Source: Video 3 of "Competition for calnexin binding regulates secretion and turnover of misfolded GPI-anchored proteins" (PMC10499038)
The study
The authors use cultured mammalian cells expressing fluorescently tagged misfolded GPI-anchored proteins, disturb protein folding or synthesis with drugs or added proteins, and follow where the misfolded proteins are over time.

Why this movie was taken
It is a live antibody-uptake test in a normal rat kidney (NRK) cell stably expressing YFP-PrP* (misfolding prion protein mutant C179A) and the lysosome marker Lamp1-mCherry. Medium contains 2.5 mM 1-deoxynojirimycin (a glucosidase I and II inhibitor), 250 nM bafilomycin A1 (blocks lysosomal degradation) and Alexa Fluor 647-conjugated anti-GFP antibody, which also binds the YFP tag. Four stacked panels, top to bottom: YFP-PrP* (green), anti-GFP antibody (white), Lamp1-mCherry (red), merge. Spinning-disk confocal. Imaging follows addition of the reagents, one image every 10 min; the printed clock runs from 0 to 240 min (the caption says 6 h). Scale bar 10 µm.

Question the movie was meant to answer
During deoxynojirimycin treatment, does antibody signal from the medium become associated with the cell, when and where, and how are YFP-PrP* and Lamp1-mCherry distributed over the same time?

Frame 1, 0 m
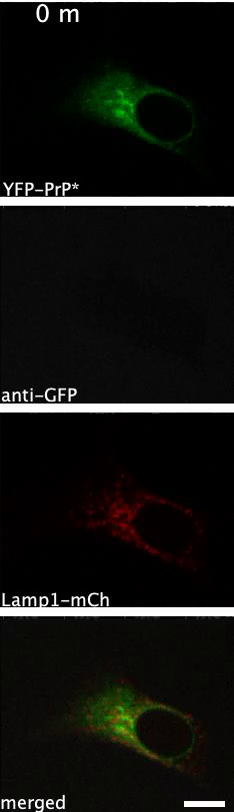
This NRK cell makes YFP-PrP*, a prion protein mutant that cannot fold properly because C179A removes a cysteine of its disulfide bond. Such GPI-anchored proteins enter the ER, where glucosidases I and II trim their N-glycans and so control binding to and release from calnexin. In earlier work, ER stress released misfolded PrP through the Golgi to the plasma membrane, from which it was endocytosed to lysosomes. Deoxynojirimycin disturbs the glycan step. The antibody cannot cross membranes, so it should meet the YFP tag only at the surface or in endosomes that have taken up medium; bafilomycin should preserve what reaches lysosomes.

At the start, YFP-PrP* lies mostly in the ER, in a thin rim along the nuclear envelope and a hazy network beside the nucleus. Brighter juxtanuclear patches are probably Golgi or dense ER; no clear surface outline is visible. Lamp1-mCherry marks separate puncta crowded on the same side of the nucleus, with a few around it. Their partial overlap with YFP-PrP* may only reflect crowding. Antibody has not accumulated on or in the cell, which appears as a faintly darker footprint against the dim medium, as expected if it excludes the antibody. So no surface exposure is detectable yet.

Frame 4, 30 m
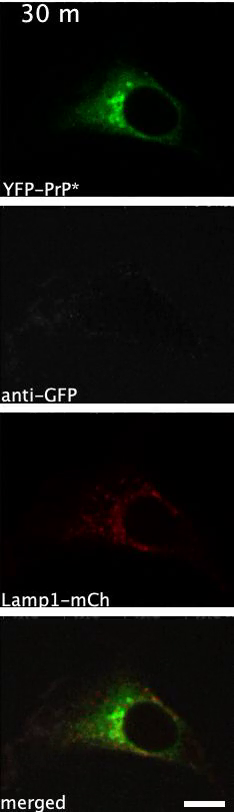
YFP-PrP* is probably leaving the ER and collecting in the Golgi. Over 30 minutes the loose patches beside the nucleus brighten and condense into a compact, lumpy cluster, while the ER haze farther out in the cytoplasm thins by about a quarter. The nuclear-envelope rim has not dimmed yet, and total YFP is slightly above its starting level, so continued synthesis or a focus shift may add to the build-up. In the study's companion movie without deoxynojirimycin, YFP-PrP* stays diffuse in the ER for hours and forms no such cluster, which favours a drug effect. Golgi is the likelier reading, since other ER stressors move PrP* to a perinuclear site within 10–30 minutes (PMC4121523), but there is no Golgi marker here. Impaired glucosidase trimming could weaken calnexin's hold on newly made PrP*, though this movie cannot show that step.

Very faint antibody signal appears by 20 minutes and is slightly clearer at 30, mainly as wisps and specks beyond the ER-rich region, on the side away from the nucleus. It probably marks the first PrP* exposed on thin cell margins. The untreated PrP* cell in the companion movie also gains marginal antibody within 30 minutes, so this first exposure need not depend on the drug. The Lamp1-mCherry puncta stay perinuclear without visible antibody, so delivery to lysosomes is not yet detectable.

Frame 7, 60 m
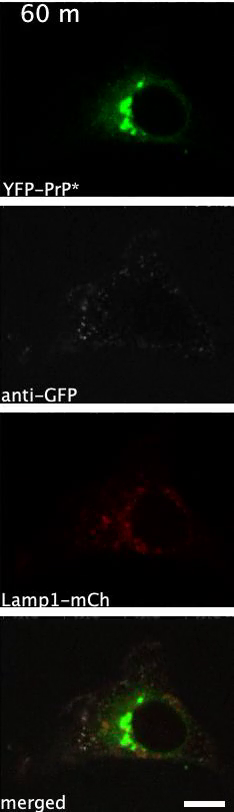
YFP-PrP* now drains from the ER into the probable Golgi, and some reaches the cell surface. The juxtanuclear cluster brightens sharply by 50 minutes into a few dense lumps hugging the nucleus, while the nuclear-envelope rim loses about a quarter of its signal from 30 to 60 minutes and the peripheral haze fades. These opposite changes suggest that export is outpacing replacement by new synthesis. The lumps keep nearly the same area from 50 to 60 minutes, but their centres saturate the display, so further loading of the Golgi could be hidden.

Antibody specks become distinct by 40 minutes and multiply by 60, tracing this cell's margins and clustering most at the edge beyond the Golgi. That pattern weakens the neighbouring-cell explanation. PrP* arriving at the plasma membrane probably captures antibody there, and the dots may be surface clusters or early endosomes. Matching YFP is hard to see, perhaps because the surface pool is small. Nonspecific binding or fluid uptake is unlikely to be the main cause: in the companion movie without deoxynojirimycin, a cell lacking PrP* gained no visible antibody in 12 h.

Most Lamp1-mCherry puncta, some now coarser, stay nearer the nucleus than the antibody, so delivery to lysosomes is still not evident.

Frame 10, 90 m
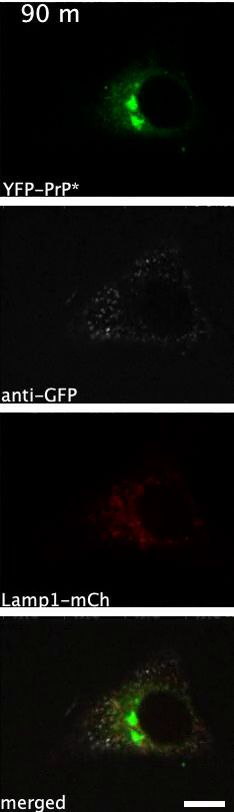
The Golgi is now probably passing YFP-PrP* onward faster than the ER refills it. The juxtanuclear lumps hold through 70 minutes, then shrink to two smaller masses by 90, and the small upper patch nearly disappears. The nuclear-envelope rim thins further, and faint YFP specks dot the cytoplasm beyond the Golgi, possibly carriers or endosomes. Bleaching or a focus shift could add to the dimming.

Antibody puncta multiply and brighten, and by 90 minutes they fill a broad zone between the cell edge and the Golgi rather than mainly tracing the margin. This fits endocytosis of antibody bound to surface PrP*, although puncta on the overlying membrane, or the slight retraction of that edge, could look similar. The Golgi stays free of antibody despite holding the most YFP, as expected if antibody reaches only PrP* that has already been exposed outside.

Lamp1-mCherry compartments look dimmer and blurrier on the same side. The antibody zone now borders and partly intermingles with them, but clear overlap, and so lysosomal delivery, is not established.

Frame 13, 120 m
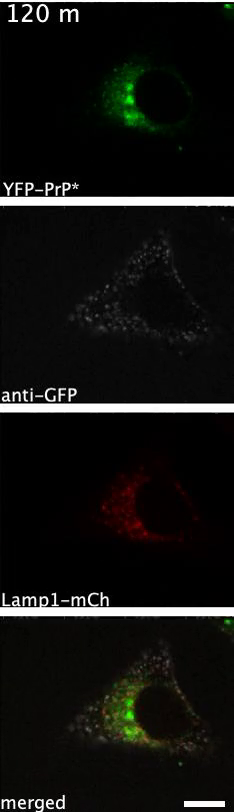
YFP-PrP* is probably still leaving the Golgi for later compartments. The two dense juxtanuclear masses dim and break up, most clearly the one farther along the nucleus from the small third patch, while YFP puncta become more numerous in the cytoplasm between them and the cell edge. These puncta could be secretory carriers, endosomes or lysosomes. The small patch is distinct again by 110 minutes, so its earlier near-disappearance was probably Golgi rearrangement or focus, not emptying.

The antibody-bearing area roughly doubles from 90 to 120 minutes as puncta, already present in all three corners of the cell, thicken there and spread inward. By 120 minutes antibody also follows the taut edge beside the nucleus as a thin, beaded line, probably plasma membrane seen side-on. This strengthens the case for surface PrP*, with puncta deeper inside probably endocytosed, though a sharper focal plane may help reveal the line.

Lamp1-mCherry puncta look crisper and remain concentrated around the Golgi. Antibody is now about as dense among them as elsewhere in the cell, but it is dim there and most of the bright puncta are still more peripheral, so the bulk has probably not reached lysosomes.

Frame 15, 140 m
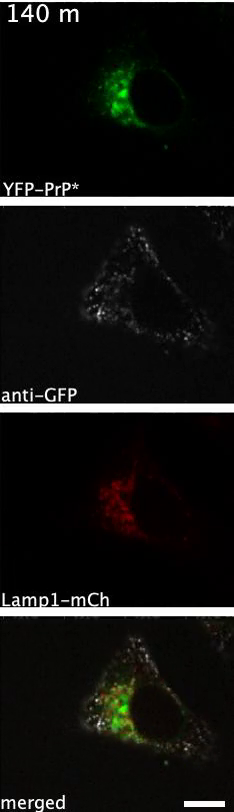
The cell keeps accumulating antibody, probably as YFP-PrP* continues to reach the surface and be endocytosed. Antibody puncta brighten, most strongly in the corner beyond the Golgi. That corner pulls in by 130 minutes, so crowding of membrane and endosomes adds to the brightening there. By 140 minutes dimmer antibody dots reach inward among the YFP and Lamp1-mCherry compartments, nearly to the nucleus, and the antibody level there is about half again that at 120, as expected if endosomes are moving toward the lysosome-rich region. A neighbouring cell that also contains YFP gains antibody puncta, so uptake is not peculiar to this cell; the companion movie's cell without PrP* takes up none, which makes binding to the YFP tag the likely route.

The probable Golgi is not steadily emptying: its more fragmented mass is compact again at 130 minutes, so the break-up noted at 120 was probably rearrangement or focus. Continuing supply from the ER may be balancing export.

Lamp1-mCherry compartments draw into a tighter, brighter cluster intermixed with YFP. Some may now contain PrP*, but the brightest antibody remains peripheral, so bulk lysosomal delivery is still unproven.

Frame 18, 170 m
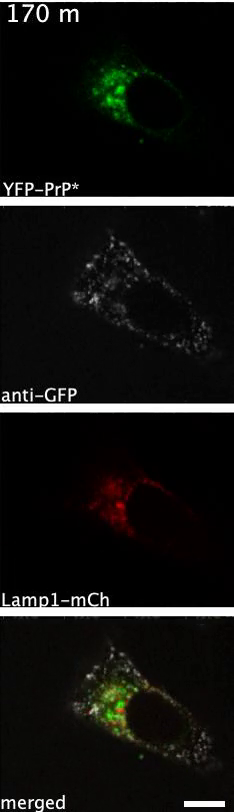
The cell is probably moving some internalised antibody from peripheral endosomes into the lysosome-rich region beside the nucleus. By 160 minutes, dim, clumped antibody signal has gathered among the YFP-PrP* and Lamp1-mCherry compartments there; it persists at 170, when antibody in this region is about a third above its level at 140. The antibody spots there now coincide with YFP puncta clearly more often than with nearby cytoplasm, and less clearly with Lamp1-mCherry. This is stronger evidence than before that antibody has entered with PrP* and reached endosomes near or within the lysosome cluster. Crowding within one optical section could still mimic late-endosome or lysosome delivery. Bafilomycin would help preserve such cargo, but it can also slow passage between endosomes (shown for EGF receptor, PMC12563051), perhaps leaving much of the brightest antibody in the cell's corners.

Delivery is uneven: a bright Lamp1-mCherry spot between the two main YFP lumps shows less YFP than they do and little antibody. Those lumps, the probable Golgi, remain brightest and largely antibody-free, but one fragments again as YFP puncta spread around it, consistent with continued export or with rearrangement.

Along the narrow strip between nucleus and cell edge, Lamp1-mCherry, YFP and antibody dots now line up, but the strip is too thin to separate plasma membrane from endosomes.

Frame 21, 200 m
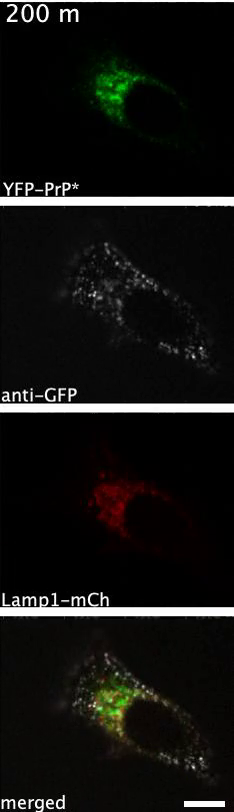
The cell probably now holds more of its YFP-PrP* in late endosomes and lysosomes, while the Golgi still handles protein on its way out. YFP puncta fill in around the two dense lumps, which by 200 minutes stand out less, and Lamp1-mCherry compartments pack into the same area, so more of the merge shows mixed YFP and Lamp1 signal. The bright Lamp1 spot between the lumps disperses, probably as lysosomes move or leave focus. YFP in this region does not visibly decline, as expected if bafilomycin blocks its degradation, though continued supply would look similar.

Antibody keeps building up here, if slowly: its level in the Lamp1-rich region rises by about a fifth from 170 to 200 minutes, to roughly twice that elsewhere in the cell, and its spots still coincide with YFP puncta. This fits gradual arrival of the surface-exposed pool. Many bright antibody puncta nevertheless remain peripheral and show no matching Lamp1-mCherry, so delivery is partial. Beside the nucleus, antibody more than doubles where the cluster tapers into the narrow strip; some of it forms a row outside the mixed YFP and Lamp1 layer, suggesting plasma membrane or early endosomes there, not lysosomes.

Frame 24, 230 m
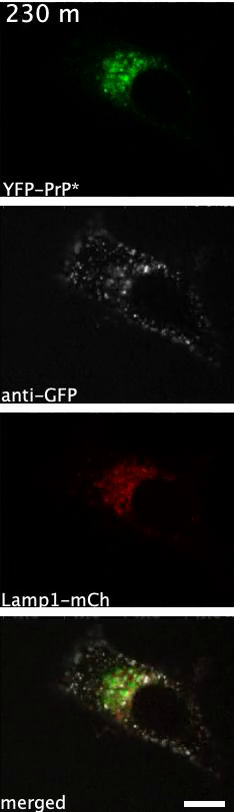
The cell is probably concentrating more internalised antibody in the lysosome-rich region. By 210–220 minutes, antibody puncta gather into a bright clump against the nucleus, where the YFP-PrP* and Lamp1-mCherry cluster tapers into the narrow strip, and the clump persists at 230. Deeper in the cluster, antibody rises by about a fifth from 200 to 230 minutes while Lamp1-mCherry there barely changes, so a general focus gain does not easily explain it. About half of the bright antibody signal now lies in the Lamp1-rich region, and the spots there coincide with YFP puncta. This supports arrival of surface-exposed PrP* in late endosomes or lysosomes, although membrane crowded into the tapering part could look similar.

The dense YFP lumps give way to a more even field of puncta interspersed with Lamp1-mCherry compartments, and the nuclear-envelope rim is now barely visible. Much of the remaining PrP* is therefore probably post-ER, shared between Golgi and endolysosomes, though Golgi fragmentation or focus could also erase the lumps.

Many antibody puncta remain peripheral, including a beaded row along the opposite flank of the nucleus, probably plasma membrane or early endosomes, so delivery still looks partial.

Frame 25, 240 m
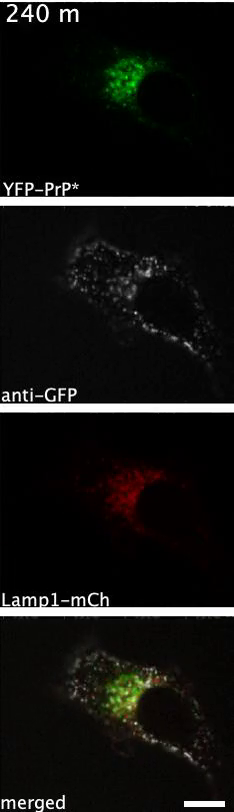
The cell ends the recorded interval with YFP-PrP* spread along the route from Golgi to endolysosomes, and changes only modestly in the last 10 minutes. YFP puncta remain interspersed with Lamp1-mCherry compartments. Deep in that cluster and along its nuclear side antibody holds or rises slightly and still coincides with YFP puncta, consistent with some surface-exposed PrP* in late endosomes or lysosomes.

The antibody clump where the cluster tapers beside the nucleus looks looser and dims by about a quarter, and a distinct Lamp1-mCherry patch now lies next to it with little antibody. That clump is therefore weaker evidence for lysosomal delivery than the deeper signal; it probably includes earlier endosomes or plasma membrane.

The beaded antibody row along the opposite flank becomes brighter and more continuous, as expected if surface PrP* still captures antibody, though focus could contribute. Antibody is now nearly three times as dense in the Lamp1-rich region as elsewhere, yet more than half of the total still lies outside it without matching Lamp1-mCherry. Uptake therefore continues to feed a large surface or early endosomal pool, perhaps partly because bafilomycin slows endosome maturation.

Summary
Misfolded YFP-PrP* starts mainly in the ER of this NRK cell: at 0 min it lines the nuclear envelope and a reticular haze, and no antibody is on the cell. Deoxynojirimycin blocks glucosidase trimming, and without the monoglucosylated glycan calnexin's glycan binding fails (PMC6953735), which probably frees PrP* for export. PrP* condenses into dense juxtanuclear lumps, probably Golgi, by 30–60 min; the outer ER haze thins by 30 min and the nuclear-envelope rim fades only after about 40. Anti-GFP, which cannot cross membranes, appears faintly at 20–30 min and as distinct puncta along the margins by 40–60 min, so some PrP* has probably reached the plasma membrane. From 90 to 140 min antibody puncta multiply and spread inward, as expected for endocytosis, while the Golgi lumps fluctuate and YFP puncta increase around them. Antibody among the Lamp1-mCherry compartments roughly doubles from 140 to 240 min, and from about 170 min its spots there coincide with YFP puncta. By 240 min PrP* is punctate and intermixed with lysosomes, and the nuclear-envelope rim is nearly gone. Much antibody remains peripheral, so lysosomal delivery looks slow and partial, perhaps partly because of bafilomycin.

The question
The movie largely answers it for one cell. Antibody becomes cell-associated: absent at 0 min, faint at 20–30, distinct at the margins by 60, abundant by 140 and still rising to 240. Meanwhile YFP-PrP* shifts from ER (0) to probable Golgi (60), then to puncta among Lamp1-mCherry compartments (200–240), which stay mainly juxtanuclear. By 240 min antibody is nearly three times as dense in the Lamp1-rich region as elsewhere, but holds under half of the total. It matches YFP puncta there better than Lamp1 itself, so arrival in the lysosomes proper is likely for some but not proven. The study's companion movie supplies controls: without deoxynojirimycin, a cell lacking PrP* takes up no visible antibody in 12 h, so binding is probably specific. An untreated PrP* cell keeps diffuse ER signal without a Golgi-like build-up for hours, which supports a drug effect on export. But that cell also gains antibody at its margins within 30 min, so uptake itself also occurs without the drug, and this movie alone cannot say how much of it the drug adds. The caption's 6 h exceeds the printed 240 min.

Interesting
1. Peripheral antibody puncta are bright but carry only a trace of YFP, just above nearby background in most later frames, whereas antibody spots in the Lamp1-rich region match YFP strongly. The surface pool may be small and transient, with antibody accumulating by repeated capture, and PrP* may concentrate only in later endosomes. The contrast is fairly clear, its cause uncertain. Test with monovalent nanobody and calibrated YFP/antibody ratios.

2. Much antibody remains outside the lysosome cluster hours after it first appears. Bafilomycin may slow endosome maturation: for EGF receptor it delays but does not stop passage to Lamp1 compartments (PMC12563051). Bivalent antibody may also cluster PrP* and alter its sorting, or the surface may simply keep supplying new cargo. Confidence is moderate for the delay, low for the cause. Test with antibody pulse-chase with and without bafilomycin, Fab, and EEA1 or Rab7 markers.

3. Probable Golgi PrP* condenses by 60 min, then fragments, recompacts and finally disperses. This could reflect a wave of export, or Golgi remodelling by cargo load. Bafilomycin is known to hamper PrP* efflux through the Golgi after thapsigargin (PMC4121523), so it may prolong this stage here. Confidence is low, since focus varies. Test with a Golgi marker, z-stacks and each drug alone, plus cycloheximide to stop new supply.

